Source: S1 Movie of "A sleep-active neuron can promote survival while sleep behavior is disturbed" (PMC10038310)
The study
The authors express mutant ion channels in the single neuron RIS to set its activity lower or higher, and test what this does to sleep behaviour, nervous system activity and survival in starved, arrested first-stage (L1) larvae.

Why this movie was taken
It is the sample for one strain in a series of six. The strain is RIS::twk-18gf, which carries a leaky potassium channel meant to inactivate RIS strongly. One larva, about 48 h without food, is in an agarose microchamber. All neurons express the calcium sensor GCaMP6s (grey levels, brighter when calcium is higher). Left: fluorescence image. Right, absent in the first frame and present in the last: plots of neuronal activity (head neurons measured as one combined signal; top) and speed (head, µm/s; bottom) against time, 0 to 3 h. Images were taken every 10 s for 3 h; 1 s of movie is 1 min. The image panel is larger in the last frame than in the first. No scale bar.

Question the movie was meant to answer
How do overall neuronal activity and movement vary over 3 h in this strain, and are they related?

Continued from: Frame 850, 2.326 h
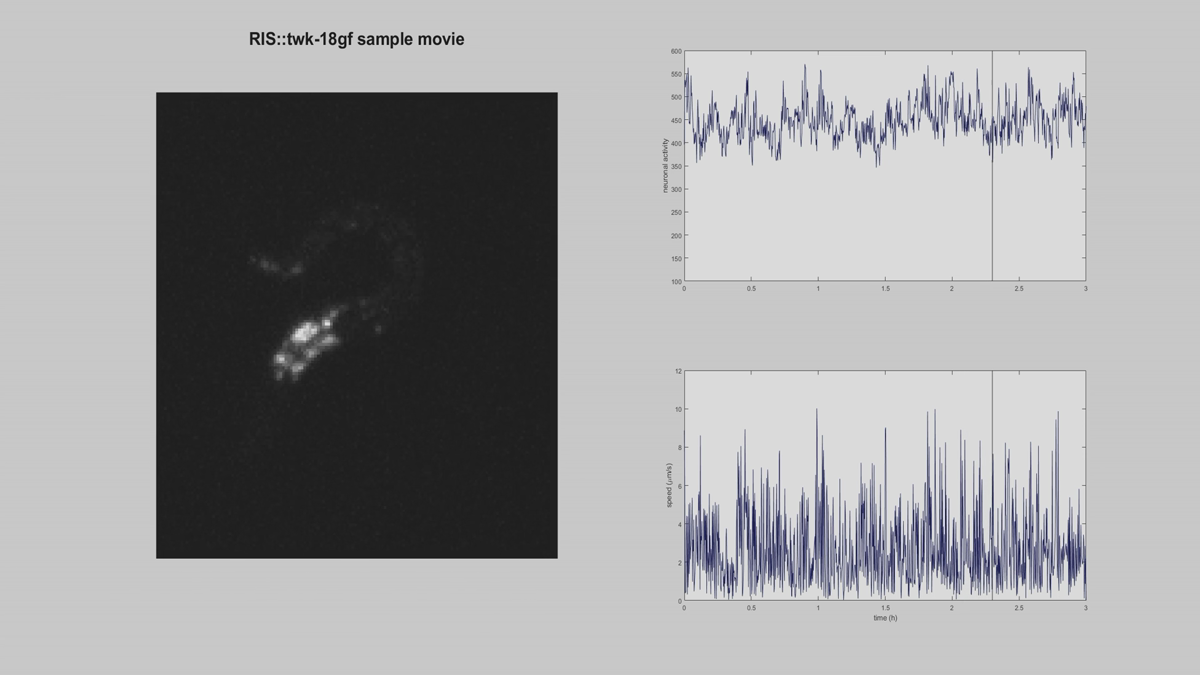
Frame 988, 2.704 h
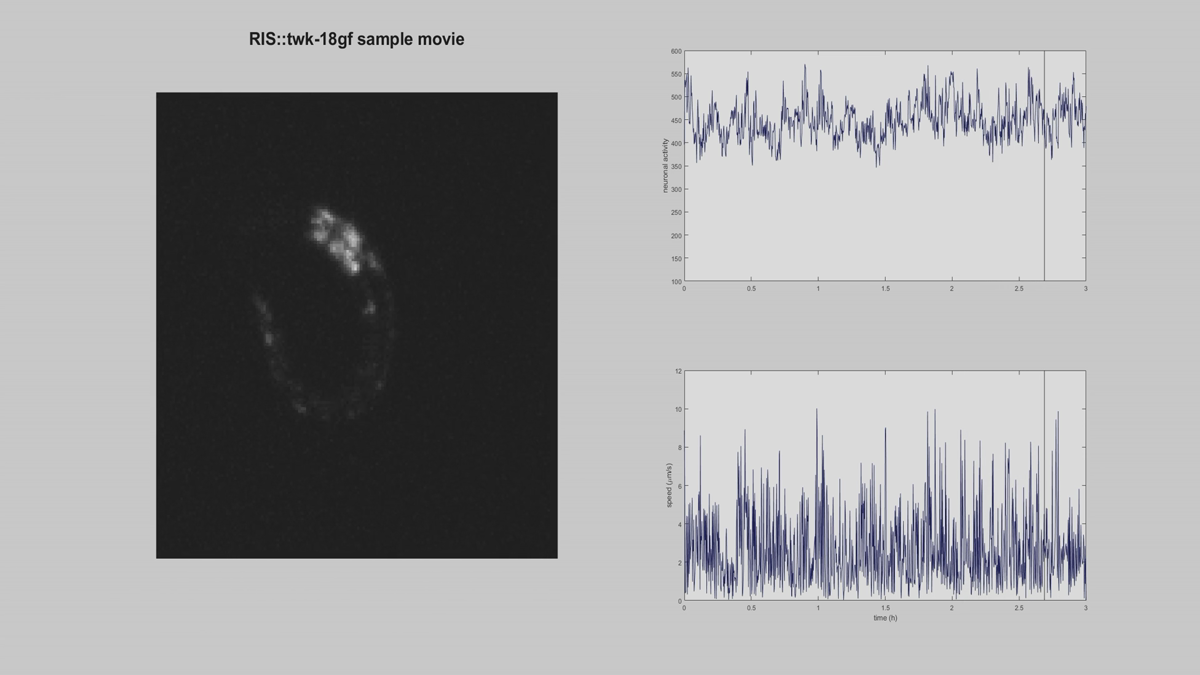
The larva stays awake through another rise and fall of head calcium and keeps reorienting. Combined head calcium climbs from the low near 2.3 h to about 560 near 2.58 h, then is falling by the cursor near 2.69 h. Head speed keeps bursting to about 8 µm/s on both the rise and the fall, so locomotor drive does not simply follow pooled head activity. Arousal circuits may lift both at times, while no RIS-driven shutdown is evident when calcium drops.

The larva swings its head round, coils with its tail ganglia beside the head, opens into a U facing roughly the opposite way, then turns back and finally bends into a second U. Its pose near 2.64 h nearly repeats that near 2.39 h despite the coil and turn between, so again a matching posture marks a return rather than rest.

Ventral cord neurons now appear as separate spots, probably through rolling or focus rather than newly raised calcium.

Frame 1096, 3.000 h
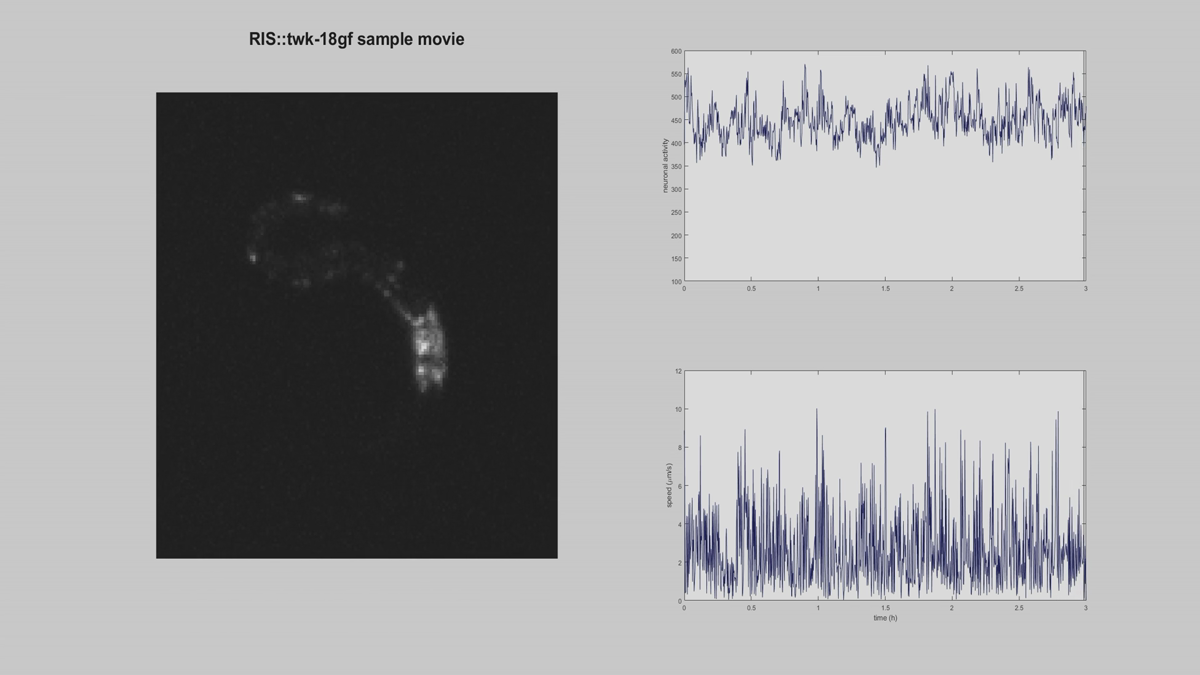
The larva ends the recording still awake, with calcium and movement again out of step. Combined head calcium drops to about 360 near 2.75 h, yet head speed bursts to nearly 10 µm/s close to 2.8 h. Calcium then climbs to about 550 near 2.9 h while speed mostly stays below about 6 µm/s, and it falls back toward mid-range by the end. Meanwhile the larva swings its head round, curls into a hook, opens into an S facing roughly the opposite way, loops its tail beside its head and uncoils again, so its motor circuits keep driving new bends.

Across 3 h, head calcium fluctuates about a high level, and the only prolonged slowing, near 0.3 h, brings no network-wide silencing. Pooled calcium and speed are therefore weakly related at best here. That fits a hyperpolarised RIS unable to impose sleep, leaving arousal circuits unchecked, but RIS voltage was not measured, and one larva without a control cannot prove the cause.

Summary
This starved, arrested larva stays mostly awake for 3 h, its head neurons active and its motor circuits repeatedly bending the body. In other work, RIS depolarises at sleep onset and releases FLP-11 peptides that dampen wake circuits; starved first-stage larvae spend about a third of their time asleep, but almost none without RIS (PMC6264389). Here the leaky TWK-18 channel should hold RIS hyperpolarised and remove that brake, though RIS activity is not seen.

The opening pose is an annotated still and reports no behaviour. Afterwards the larva repeatedly coils, uncoils and changes heading, usually within 20 s. Combined head calcium fluctuates between about 345 and 570 without a lasting collapse. Head speed is mostly 1 to 5 µm/s, with bursts to about 10. The larva slows for about 7 minutes from 0.27 h and ends in a held coil, while calcium sags to about 370 and then recovers during the stillest part. It breaks out into its fastest sustained movement, near 0.4 to 0.5 h. Calcium touches its lowest value near 1.44 h while the larva keeps moving, is high along with fast bursts near 1.8 to 1.9 h, and holds near 550 around 2.0 h with only moderate speed. Near 2.3 and 2.75 h calcium dips again during fast bursts.

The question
Answered for this larva. Head calcium varies around a sustained level, movement continues in irregular bursts with one short slow spell, and the two are barely related: read off the plots, their rank correlation is only about 0.1. Both are high near 1.8 to 1.9 h, but calcium recovers while the larva is slowest near 0.35 h, and bursts of about 8 to 10 µm/s fall on calcium dips near 0.99 and 2.3 h. The full traces, visible from 0.058 h to 3.000 h, show this best; images such as 1.192 and 1.948 h confirm changing posture.

The wild-type sample of the same series looks very different: head calcium repeatedly falls to about 130 to 170 as speed drops to about 0.2 to 0.4 µm/s, and the two rise together (rank correlation about 0.75). The sample of another strain in the series, RIS::egl-23gf(strong), like this one, lacks such shared shutdowns. This fits RIS being needed to silence network and movement together, but with one larva per strain, and no readout of RIS, it cannot prove the cause.

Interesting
First, the slow spell from 0.27 h may be quiet wakefulness, or sleep that starts without RIS but fails to silence the network. The slowing is clear, and recovering calcium with an abrupt exit favours quiet wakefulness, but its identity is uncertain. Testing arousal thresholds during such spells, in RIS::twk-18gf and control larvae, would help separate these.

Second, head calcium drifts over tens of minutes, as in its rise from 1.44 to 1.8 h. This could be an arousal fluctuation that persists without RIS, perhaps neuromodulatory, but tilt and focus could contribute. I have low to moderate confidence. Volumetric imaging with a calcium-insensitive reference marker, then repeating it in neuromodulator mutants, would test this.

Third, the larva repeatedly coils with its tail ganglia beside its head. The coils are clear, but whether they are omega-like turns, escape attempts or bends imposed by the chamber is a guess. Faster imaging in larger chambers, compared with control and fed larvae, would show whether they depend on confinement, RIS or starvation.

